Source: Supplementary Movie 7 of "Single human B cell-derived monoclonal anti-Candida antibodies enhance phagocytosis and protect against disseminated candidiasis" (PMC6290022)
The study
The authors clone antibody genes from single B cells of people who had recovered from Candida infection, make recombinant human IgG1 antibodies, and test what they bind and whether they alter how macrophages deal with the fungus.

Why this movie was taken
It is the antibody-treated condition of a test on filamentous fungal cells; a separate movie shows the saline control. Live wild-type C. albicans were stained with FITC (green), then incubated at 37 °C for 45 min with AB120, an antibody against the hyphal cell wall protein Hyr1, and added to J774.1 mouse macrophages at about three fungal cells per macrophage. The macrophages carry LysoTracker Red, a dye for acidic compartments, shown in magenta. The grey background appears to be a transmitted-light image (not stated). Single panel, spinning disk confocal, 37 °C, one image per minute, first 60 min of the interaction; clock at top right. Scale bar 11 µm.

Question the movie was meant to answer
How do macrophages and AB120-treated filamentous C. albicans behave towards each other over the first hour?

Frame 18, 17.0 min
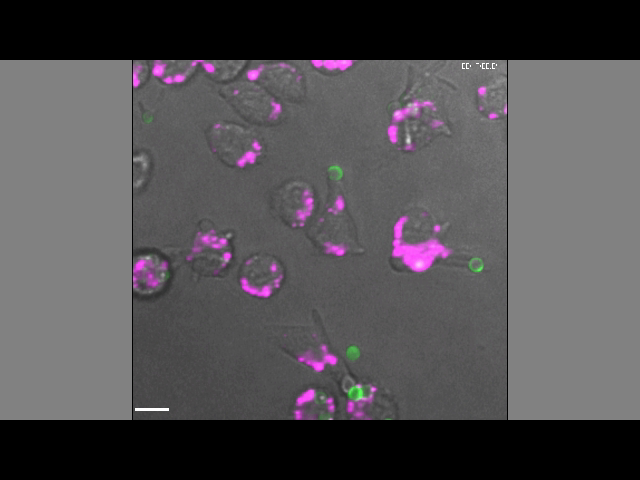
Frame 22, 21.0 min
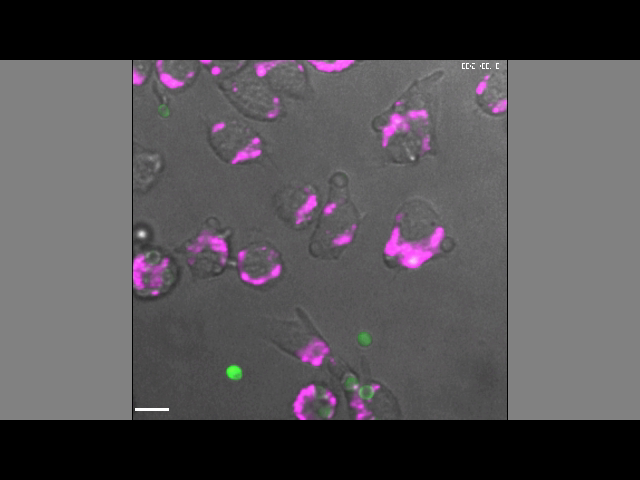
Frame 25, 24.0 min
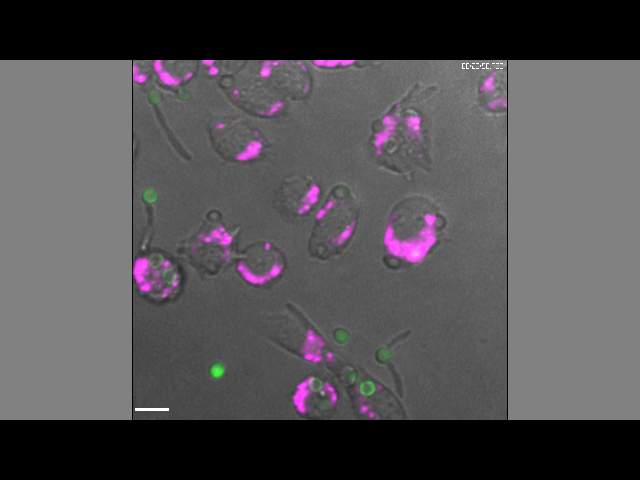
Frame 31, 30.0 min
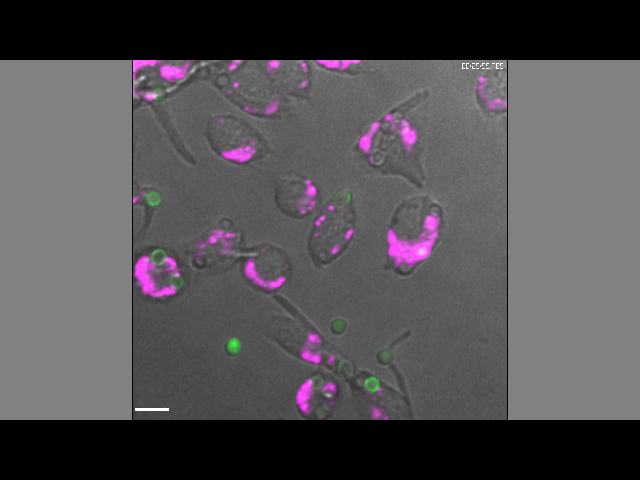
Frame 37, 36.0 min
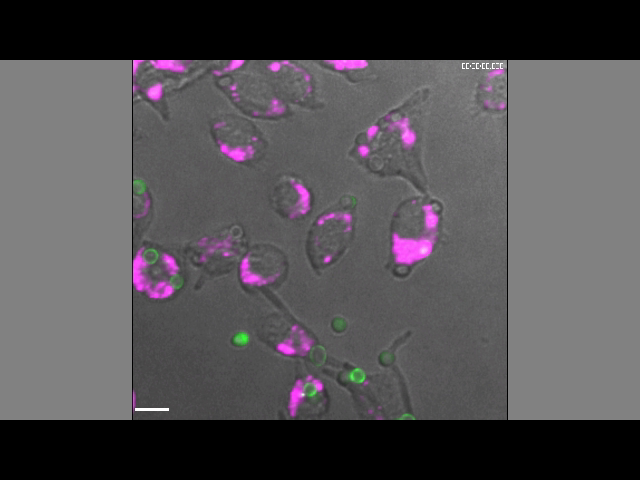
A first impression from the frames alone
FITC disappears within about a minute as a clear membrane sleeve wraps the yeast, without LysoTracker arriving and without recovery. Frames show: the tethered yeast stays brightly FITC-labelled to 17 min, then is an unlabelled outline inside a thin clear sheath at 18 min. It is drawn to the cell margin by about 20-21 min and stays unlabelled with a visible outline to 59 min. The oval fungus also lost FITC around its capture at 7-8 min. Established: FITC is dimmer at low pH. Inference: the sleeve may acidify quickly without a LysoTracker-retaining compartment, or the macrophage may strip the FITC-labelled outer wall. The lack of recovery sets these yeasts apart from others in the field whose FITC returned, but the fluorescence focal plane could still have been lost as the yeast was lifted.

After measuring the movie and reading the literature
Captured yeast's green label vanishes within one minute
As macrophages draw in yeasts, the green coat label usually disappears from the image within a minute or so and stays gone, which the authors already use as their sign of complete engulfment, and these movies cannot tell whether acid dims the dye or the yeast simply leaves the thin imaged plane.

The cause of this fluorescence loss cannot be tested with these movies: no z-stack, second wall dye or neutralisation step is available. What follows separates what is seen from what is inferred.

Seen: a hyphal Candida cell is tethered by its filament to a heavily LysoTracker-loaded macrophage. A thin clear sheath extends along the filament and round the yeast. Green signal falls from 13,871 at 15 min to 9,409 at 17 min and 152 at 18 min, then is zero in every frame from 20 to 59 min although the outline remains. No magenta lies on the yeast at first. An oval fungus taken by the same macrophage loses its label between 7 and 8 min and never regains it.

Loss at capture is not special to this cell or to AB120. Of ten captured fungi followed in three movies, eight lost at least 95% of their green in a single one-minute step at least once, and the other two went dark more gradually. These were chosen by eye, mostly in fixed windows.

Two of the ten came back. A saline-control yeast reads 11,178, then -44, then 12,009 in consecutive frames while the rest of the field stays green. Another yeast in this movie blinks repeatedly and is fully bright at 49 min. A free fungus settling into view has an outline before it has much green. Loss can therefore be reversible, as expected if a yeast leaves the imaged section. The tethered yeast's transmitted-light ring also changes as it darkens.

Several measurements oppose that reading. Eight of ten fungi did not return fully; uncaptured neighbours in the AB120 yeast movie stay green; one yeast darkens in a minute with its outline visible inside the macrophage; the blinking saline yeast shows no ring change and later fades over about 15 min, as acid would do. I therefore put leaving the section at about 45%, acid quenching at 40%, stripping at 4%, and the rest unassigned. Against quenching, green reappears in yeasts of the left-hand macrophage. Clipped display black prevents separating dim from absent.

The source paper already uses this event: complete engulfment is "indicated by loss of" FITC fluorescence, shown in Fig. 8b and timed for filamentous cells in Fig. 8d. Supplementary Figure 7 adds only human macrophage timings. PMC3809565 used the same rule earlier. What remains is a caution about method: in 2 of 10 fungi, darkness was temporary, so one dark frame is not proof of ingestion.

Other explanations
Acid quenching in the new phagosome or sleeve, about 40%. For: FITC dims at low pH (established); loss goes with capture in 3 movies and is lasting in most fungi; S fades gradually from 12,009 (f12) to 1,376 (f20) to -110 (f30). PMC6134096 reports a mean pH of 5.03 at 1 h in C. albicans phagosomes. Against: S and B recovered fully after going dark; the two yeast windows of the left macrophage show green again after low values (top window 0 at f16, 6,352 at f28; green in both until about f50), though those yeasts' identity and enclosure were judged by eye; PMC4324242 found acidification delayed in phagosomes with live cells.
Macrophage or other material blocking light, or reattachment and release: about 11% for unlisted causes, not tested.
Wall stripping, about 4%: no green seen in or on the macrophage near A afterwards, but diffuse dim label would be clipped.
Bleaching as the cause: rejected; A fell about 17% over f3-f16, then to near zero in a minute.
Dropped green frame or global refocus: rejected; other fungi stay green at f19 and at saline f11, and transmitted-light sharpness stays near 3.1-3.3 around the loss.

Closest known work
PMC3809565 (passages opened), the nearest: same FITC staining and assay; a fungus is taken as fully ingested when its FITC signal is lost. Same phenomenon and rule; differs in phagocytes (human macrophages and PMNs) and no AB120. What is left: visible sheath at the moment of loss, and reversible loss in 2 of 10 fungi here.
PMC6290022 (source, opened): same rule in these very movies.
PMC4324242 (passages opened): FITC-labelled C. albicans with LysoTracker; acidification delayed with live fungi; FITC used to estimate pH. Differs: follows maturation after uptake.
PMC6134096 (passages opened): ratiometric FITC pH in C. albicans phagosomes, about 5.0 at 1 h. Differs: no account found of loss at wrapping.
PMC3305454 (passages opened): staged live imaging; Video S4 legend reports FITC fungi co-localising with LysoTracker in phagosomes, against FITC loss being universal.
PMC4238376 (passages opened): same staining, no FITC-loss rule in the passages returned.
PMC5897098 (listing only): incompletely sealed tubular phagosomes on hyphae.

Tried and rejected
Global focus jitter or a dropped green frame: rejected. Bleaching as the cause: rejected. Ring contrast as a height gauge: changes in A, weakly in B, not at all in the saline blink, and compression disturbs it, so inconclusive. Focus as the sole cause of all losses: not supported, since 8 of 10 captured fungi did not return fully. My earlier statement that sampled frames show no return is replaced by an every-frame test. Search for macrophages stripping labelled Candida wall: nothing close.

